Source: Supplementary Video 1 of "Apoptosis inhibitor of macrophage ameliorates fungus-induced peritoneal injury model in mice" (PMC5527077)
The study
The authors compare AIM+/+ and AIM−/− mice in a fungus-type peritonitis model, and test in culture how different cell types handle dead-cell debris, with or without a coating of recombinant AIM.

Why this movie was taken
It accompanies the culture assays with bone-marrow-derived macrophages polarized to an M1-like (LPS + IFN-γ) or M2a-like (IL-4 + IL-13) state. Videos 1 and 2 cover these two types; this one is probably M1-like, but the caption does not say. Genotype and AIM coating are also not stated. By the methods, macrophages carry CellTracker Green, and debris is heat-killed human mesothelial cells (Met-5A) labelled with a far-red dye (FVD660), so green should be macrophages and red debris. Live imaging used an incubator fluorescence microscope; the single panel looks like a transmitted-light image with colour overlay. 22 frames; no clock, frame interval or scale bar is given.

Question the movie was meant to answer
How do the macrophages behave towards the labelled debris, and do they take any of it up?

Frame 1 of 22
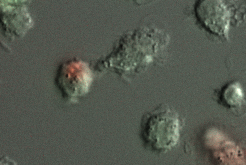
Macrophages clear dead cells by touching them with thin processes and ruffles, binding them through surface receptors, and pushing actin-driven membrane around them until the cargo is sealed in a phagosome, which then fuses with lysosomes. Here bone-marrow-derived macrophages carrying CellTracker Green share a dish with heat-killed mesothelial cells labelled with FVD660. Because heat kills by necrosis, the debris probably offers exposed phosphatidylserine and denatured protein as binding cues. In injured kidney, AIM binds such debris and promotes its uptake (PMC6223838), but whether AIM is present here is not stated. The test is whether these macrophages, probably M1-like, find, hold and internalise the debris.

At the start the macrophages are spread apart and differ in activity. The central one is polarised, with a broad, ruffled, vesicle-rich body at one end and a narrow process at the other, reaching up to a compact round cell. That neighbour carries FVD660 concentrated on one side and a CellTracker-like signal over the rest, so it may be a macrophage that already holds debris, or debris lying against or over one; a single projected view cannot separate these. A larger FVD660-labelled mass lies farther off, near a rounded macrophage with a thin ruffled rim. It joins a smooth, out-of-focus lobe to a granular part dotted with dark, vacuole-like spots, so it too may already involve a macrophage. No engulfment can be claimed yet.

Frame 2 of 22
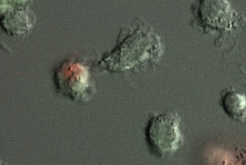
The macrophages are reworking their edges through actin-driven ruffling, the kind of constant membrane sampling that lets them meet cargo, but none visibly takes in new debris over this interval. The central macrophage draws its body into a smoother spindle and throws out a fringe of folds and thin spikes. Most of these lie on the flank and end away from the labelled neighbour, so this looks more like general exploration than a directed reach. Its narrow process still points at that neighbour without clearly advancing.

The neighbour pushes out a new ruffled lobe on the side opposite its FVD660 patch. Heat-killed cells cannot do this, so its CellTracker-like part is probably a living macrophage. The debris stays at the same pole and about the same size, held on or in the cell; bound and internalised cargo still look alike here.

The larger debris mass shifts away from the nearby rounded macrophage with no visible contact between them, so drift, or pulling by an unseen cell, is likelier than uptake.

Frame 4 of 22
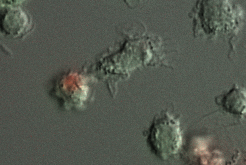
The macrophages are still searching widely, and their larger debris target now lies almost beside one of them, but no uptake is visible. The FVD660-labelled mass first edges toward the lower macrophage, then shifts quickly to its flank. That macrophage had put ruffles out on this side just before, yet its edge there is now smooth and no process visibly grips the mass. Granular, ruffled material trails at the mass's far side, so another macrophage may be holding and moving it; passive drift remains possible.

The rounded macrophage nearby becomes angular, pushing out a loop of membrane and long, thin threads toward the debris area. Its body has not crossed that ground, so these are probably actin-based filopodia rather than retraction fibres.

The central macrophage broadens its end facing the debris-bearing neighbour and adds a pointed protrusion beside it, while still fanning ruffles from its far end. The neighbour's debris patch persists, still either bound or internalised.

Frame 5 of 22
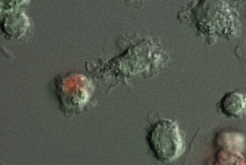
The larger debris mass leaves the lower macrophage without being captured, so closeness alone was not enough for a stable hold. It moves back by more than its smooth lobe's own width, toward the side where granular material trailed earlier. Below the lobe it still shows the granular, vacuole-spotted FVD660-labelled region seen at the start. This fits a macrophage carrying it, though no CellTracker-bearing body is clear there and drift remains possible. The lower macrophage keeps a smooth flank and puts only a faint ruffle out at its far end.

The rounded macrophage withdraws its long threads and becomes compact again, as expected if exploratory filopodia disassemble when they gain no lasting grip. A separate thin strand lies beside the lower macrophage; its owner is unclear.

The central macrophage instead extends its narrow end as a ruffled process, with a membrane loop close to the neighbour's debris-bearing pole. That neighbour rounds up, and the FVD660 patch now sits more within its outline. This hints at closer enclosure, but a tilt or focus change could do the same.

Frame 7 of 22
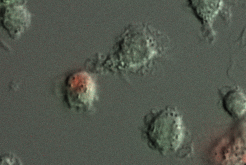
The larger debris mass still looks more like cargo travelling with a living macrophage than free dead cells, although no act of engulfment is seen. As its smooth lobe moves away, the FVD660-labelled region beside it extends back toward the lower macrophage. The small, dark, vacuole-like spots that have marked this region since the first frame move with it and resemble those in the unlabelled macrophages. A debris-laden macrophage crawling in is a little likelier than drift, though the label could also come from debris lying above or below it. The rounded macrophage extends its near pole to the edge of this mass, perhaps making contact.

The debris-bearing neighbour elongates, with similar spots across its FVD660 patch and the label still at one pole. This favours internalised cargo without proving it. The central macrophage keeps its ruffled process close to that pole, but gains no visible label.

The lower macrophage resumes ruffling, with vacuoles lining its margin, probably macropinosomes formed as ruffles fold back and trap fluid.

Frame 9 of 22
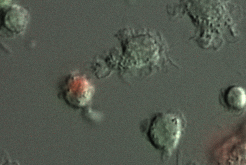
The debris-bearing macrophage keeps its cargo while remodelling the rest of its body, which further supports stable holding but still shows no engulfment. It rounds up, then by this frame sends out a narrow-necked lobe from the pole opposite the FVD660 patch. The lobe carries no visible debris label and is blurred, so it probably lifts off the dish, as a ruffle or a pressure-driven bleb would.

The central macrophage first shortens its narrow end, then opens it into a thin, folded lamella facing the debris-bearing pole. Such a sheet could become a phagocytic cup, but a gap remains and it gains no FVD660 signal, so this is still probing.

The rounded macrophage pulls back from the larger debris mass and contracts into a smooth sphere, so any contact was brief. The lower macrophage sends fine threads toward that mass, then becomes teardrop-shaped without capturing it. Meanwhile, the upper macrophage spreads a broad, vacuole-rich ruffled front, showing that vigorous ruffling does not require visible debris nearby.

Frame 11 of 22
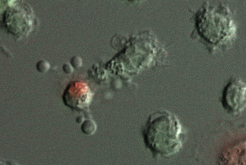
The debris-bearing macrophage blebs violently, and whether it is dying or only stressed cannot yet be told. It swells out smooth blebs on several sides, as happens when actomyosin contraction squeezes cytoplasm into membrane freed from the cortex. The lobe at frame 9 was probably the first of them. By this frame round vesicles lie around a compact body: those below hang from a thin stalk, and some above are spaced with a small bead between them, like beads on a string. The links of the others cannot be seen. Apoptotic monocytes make similar beaded protrusions (PMC4490561), so apoptosis is a strong possibility. Living cells, however, also push out blebs and draw them back within minutes (PMC4632591), and lytic ballooning is a third option. The cause, whether cargo load, activation or light damage, is unknown.

The FVD660 patch stays in the body and the blebs carry no debris label and little CellTracker signal, so the cargo is not dispersed with them. Two blurred vesicles lie beside the central macrophage's vacuole-rich narrow end, but none is visibly engulfed.

The other macrophages show no such fragmentation: the rounded one ruffles again, the lower one folds a curved sheet over itself, and the upper one contracts its broad front.

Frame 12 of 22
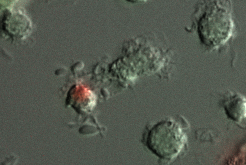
The debris-bearing macrophage's blebs are changing from taut spheres into flattened, oval bodies on thin, branching stalks, while its compact body still holds the FVD660 patch. At least those above and below the body are tethered to it. The blebs have probably lost internal pressure and been drawn out along membrane strands, which in other apoptotic cells can help fragments separate. A living cell re-anchoring its blebs as protrusions could look similar, so death remains possible, not proven.

The central macrophage spreads a thin, folded sheet from its narrow end up to the debris-bearing pole, apparently closing the earlier gap. One vesicle lies at the sheet's edge, and the other is no longer distinct; uptake, movement or defocus could explain this. Contact with a dying neighbour would fit early efferocytosis, but no cup closes and no FVD660 label clearly enters the central macrophage.

The lower macrophage keeps ruffling as the larger debris mass moves farther away.

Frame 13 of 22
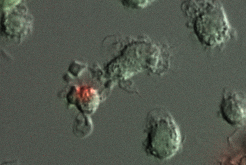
The debris-bearing macrophage pulls its outlying membrane back into larger lobes instead of continuing to fragment. The flattened body on stalks below it is replaced by a rounded, folded lobe on one narrow neck, and the small bodies above give way to an angular lobe close against the cell. A stressed but living cell, drawing its blebs back under a rebuilt cortex, fits this better than steady break-up into apoptotic bodies, though dying cells can also bleb in cycles. The FVD660 patch stays at the same pole, with only a faint haze beyond it that may be out-of-focus label.

The central macrophage's narrow end now appears to be bridged to this cell's flank by folded membrane, with an oval body lying in the bridge. It may be gripping a bleb, but no cup closes and no FVD660 label passes across. Its underside opens a thin loop trailing a fine thread.

The lower macrophage spreads a broad, thin hood from one pole, away from the larger debris mass.

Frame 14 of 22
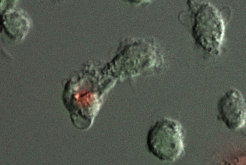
The debris-bearing macrophage takes its blebs back into a larger, smoother body while the central macrophage closes the gap to it. The lower lobe shortens onto the cell as one smooth, rounded bulge, and the separate lobes above merge into a close-fitting margin. The FVD660 patch, formerly at the pole, is now surrounded by unlabelled material, including a rounded, faintly labelled body beside it. Returning bleb membrane and cytoplasm would bury the patch in this way.

A vacuole-rich, ruffled extension now joins the two cells along the upper side and a straight, taut strand along the lower side, so they nearly share one outline. The strand suggests firm adhesion under tension. The central cell may also be starting to spread membrane around its neighbour, as in early engulfment, but its own body is not clearly reduced, no closed cup is visible, and the debris label has not entered it.

The central cell has also withdrawn its underside loop, leaving a fine thread. The lower macrophage retracts its hood and rounds up, so its spreading was transient.

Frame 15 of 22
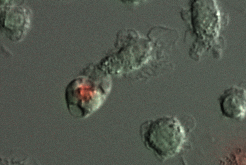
The debris-bearing macrophage finishes drawing most of its blebs in and becomes a smooth, taut body still attached to the central macrophage. The lower bleb now lies almost wholly within a rounded contour as a clear compartment, beside the compact FVD660 patch, and another pale compartment lies next to the central cell's vacuole-rich neck. Cortical actomyosin contraction would retract the blebs and round the cell up, whether it is living or dying. The pale compartment at the junction could be one more bleb, or membrane from the central cell beginning to wrap its neighbour; no sealed phagosome is seen and the central cell's body keeps about its usual size. The debris label does not enter it.

The central macrophage meanwhile fans broad, thin ruffles and a large loop from its opposite end, so attachment has not stopped its exploration. The lower and upper macrophages also push out new membrane folds without touching labelled debris, as before.

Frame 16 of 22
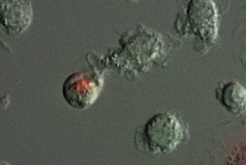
The two cells are stretched apart but stay tethered, so their contact so far is adhesion between two separate cells. The debris-bearing macrophage contracts into a nearly smooth sphere, and the pale compartment beside the neck shrinks to a narrow, tapered strand. The clear bleb at its far end is no longer distinct. Reabsorbed blebs and cortical actomyosin tension would explain this rounding, which could belong to a stressed living cell or a dying one.

The central macrophage draws its body back and gathers its broad far-end ruffles into short folds around its margin. Its vacuole-rich tip remains linked to the sphere by a thin strand, with a slender membrane loop rising at the junction. Adhesion therefore probably persists under tension, though which cell owns the loop is unclear.

The FVD660 patch stays compact within the sphere's outline and none passes along the strand. This fits cargo already held by the neighbour, not transfer to the central macrophage.

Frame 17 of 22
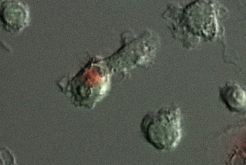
The central macrophage closes on its debris-bearing neighbour again, so the parting at frame 16 was a brief stretch within a lasting adhesion. It thins into a narrow column of clearly smaller footprint while the neighbour's outline grows by about a third. The neighbour, smooth just before, is now angular, granular and ruffled, with a small membrane fold at its far side. Two readings fit. The neighbour may be alive and re-spreading after its blebs, or the central macrophage may be sending its own vacuole-rich cytoplasm and membrane over it, as in engulfment. The second would also explain why the central cell thins, and it leaves open whether the neighbour is dying.

The thin strand is replaced by a broad junction with a taut shared upper edge and fine spikes; actomyosin tension through the contact probably straightens that edge. A curved fold lies between the junction and the FVD660 patch, perhaps a cup rim, but equally the neighbour's own ruffle. The patch stays compact in the neighbour, beside a ring-like vacuole, and no label enters what remains of the central cell's column.

The lower macrophage gathers its side veils into ruffles at one pole, without debris contact.

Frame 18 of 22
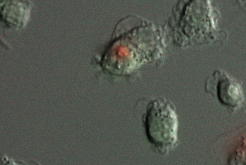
The debris-bearing macrophage is drawn against the central macrophage until the two share one compact oval outline, the closest association so far. The central cell's far end stays nearly in place while its column shortens and the neighbour travels about a cell width toward it, carrying the FVD660 patch. Actomyosin contraction through the lasting adhesion would reel the neighbour in, though it may also have crawled, leaving the small tuft and blurred fringe on its trailing side.

Full engulfment is not shown: a faint curved boundary and a row of vacuoles still seem to separate the two bodies, and the label stays on the neighbour's side. Overlap or early cell fusion is possible, but frame 16 warns that such joining can reverse. The patch has a smaller, brighter core with a diffuse halo, which could mean compacted cargo or just a focus change. A large, thin membrane loop arches over the junction, owner unclear.

The rounded macrophage opens a broad ruffle, and the lower one elongates, ruffling at both ends; neither touches debris.

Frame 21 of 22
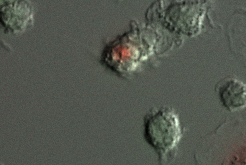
The central macrophage and its debris-bearing neighbour stay joined as one body through this interval, a longer union than those before the parting at frame 16. Their joint outline now covers only about three-quarters of the area the two cells covered separately at the start. They must therefore overlap, stack or contract together. Within it the central cell's visible share shrinks to a pale cluster of folds and vacuoles, while the trailing tuft is drawn in. The central cell may be climbing over or around its partner, but overlap, fusion or simple contraction would look similar, and no cup is seen to close. The FVD660 patch stays within the original neighbour's side. Its core widens briefly at frame 20 and then tightens, leaving an uneven texture, perhaps from rearranging cargo or a focus change.

The upper macrophage pushes vacuole-rich ruffles up to the pair's near end from frame 19, probably making contact, but gains no debris label.

A broad, thin membrane outline now surrounds ground beside the larger debris mass. This strengthens the reading that a spreading macrophage carries that mass, although another cell could own the sheet. The lower and rounded macrophages contract, then put out small ruffles without taking debris.

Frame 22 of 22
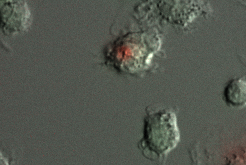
The joined pair tightens further and the upper macrophage mostly draws away, so the movie ends with a lasting association that looks like engulfment or deep overlap but does not prove it. The pair's outline is now about two-thirds of the two cells' original combined area, little more than the central macrophage had alone, and it lies where that cell stood. The central macrophage's pale folds gather into a rounded, bright-rimmed cap pressed against the debris-bearing body. Membrane retraction and actomyosin contraction would compact it this way. If the rest of the central cell has spread over its partner, the cap is simply the part not covering it. A curved boundary still sets the cap apart, which argues against complete fusion. Fine spikes and a thin loop around the pair show that its edge remains active.

The FVD660 patch keeps its place and an uneven texture, without clear spread into the cap. The debris was probably inside the neighbour before the movie began, so what the central cell may be taking in is a debris-laden cell, not free debris.

The upper macrophage pulls back its ruffles, leaving only faint folds near the pair, so its contact was brief. The broad sheet by the larger debris mass collapses into small folds near it, as expected if the carrying macrophage retracted it. The rounded macrophage loses its veil, while the lower one throws out loops without taking debris.

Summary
Macrophages search for dead cells with actin-driven ruffles and filopodia, bind them through surface receptors and draw them in by membrane wrapping and contraction. There is no clock, so times are frame numbers. Throughout, the macrophages ruffled and rebuilt their edges, mostly without gaining debris label. In frames 1–9 the central macrophage probed a neighbour that already carried FVD660 at one pole, while the larger, vacuole-spotted debris mass moved past the lower and rounded macrophages uncaptured. In frames 9–12 the neighbour blebbed strongly, and by frame 16 it had pulled its membrane back into a smooth sphere. The central macrophage bridged to it (12–15), was stretched to a thin strand (16), then thinned as the neighbour's outline grew (17), and the neighbour moved nearly a cell width to it (18). By frame 22 the two formed one compact body, about two-thirds of their original combined area and in the place of the central macrophage alone, with FVD660 inside its outline. Adhesion and actomyosin pulling probably drove this; wrapping, overlap or fusion may have completed it.

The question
The movie answers the question partly. It shows that a macrophage can touch, hold and probably pull in an FVD660-bearing target: compare frames 1, 13, 16, 18 and 22. The small final footprint makes uptake or deep overlap the likelier reading, but a curved boundary remains and no cup or sealed phagosome is seen. The target also ruffles early on and has CellTracker-like signal, so it is probably a debris-laden macrophage rather than free debris; its own uptake would predate the movie. Other macrophages met or approached labelled material without taking it (4–9). One event, with polarization, genotype and AIM coating unstated, cannot show an effect of AIM.

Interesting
First, the debris-bearing cell puts out beaded blebs and then takes them back (9–16). Apoptotic monocytes make similar beaded protrusions (PMC4490561), but living cells also retract blebs (PMC4632591), so this could be early death or reversible stress. I cannot choose, because the granular margin at frame 17 may belong to the central cell. Annexin V and a membrane-impermeant dye during imaging would separate these, with debris-free macrophages controlling for light damage.

Second, the central macrophage may capture a whole cargo-laden neighbour (12–22), so debris could pass through successive eaters. In other work, bone-marrow-derived macrophages eat dead macrophages and inherit their cargo (PMC6571464). I am fairly sure of the close association and unsure of engulfment; fusion is also possible. Labelling two macrophage populations differently, with confocal stacks and a pH-sensitive debris dye, would distinguish these; myosin II inhibition would test the pulling.

Third, vigorous ruffling, often with vacuoles that are probably macropinosomes, occurs in macrophages without debris contact, and proximity alone does not cause capture. Recognition, rather than motility, may limit uptake, though I hold this weakly because focus and contact are uncertain. Fluid-phase dextran would test macropinocytosis; blocking phosphatidylserine or scavenger receptors, with and without AIM, would test recognition.

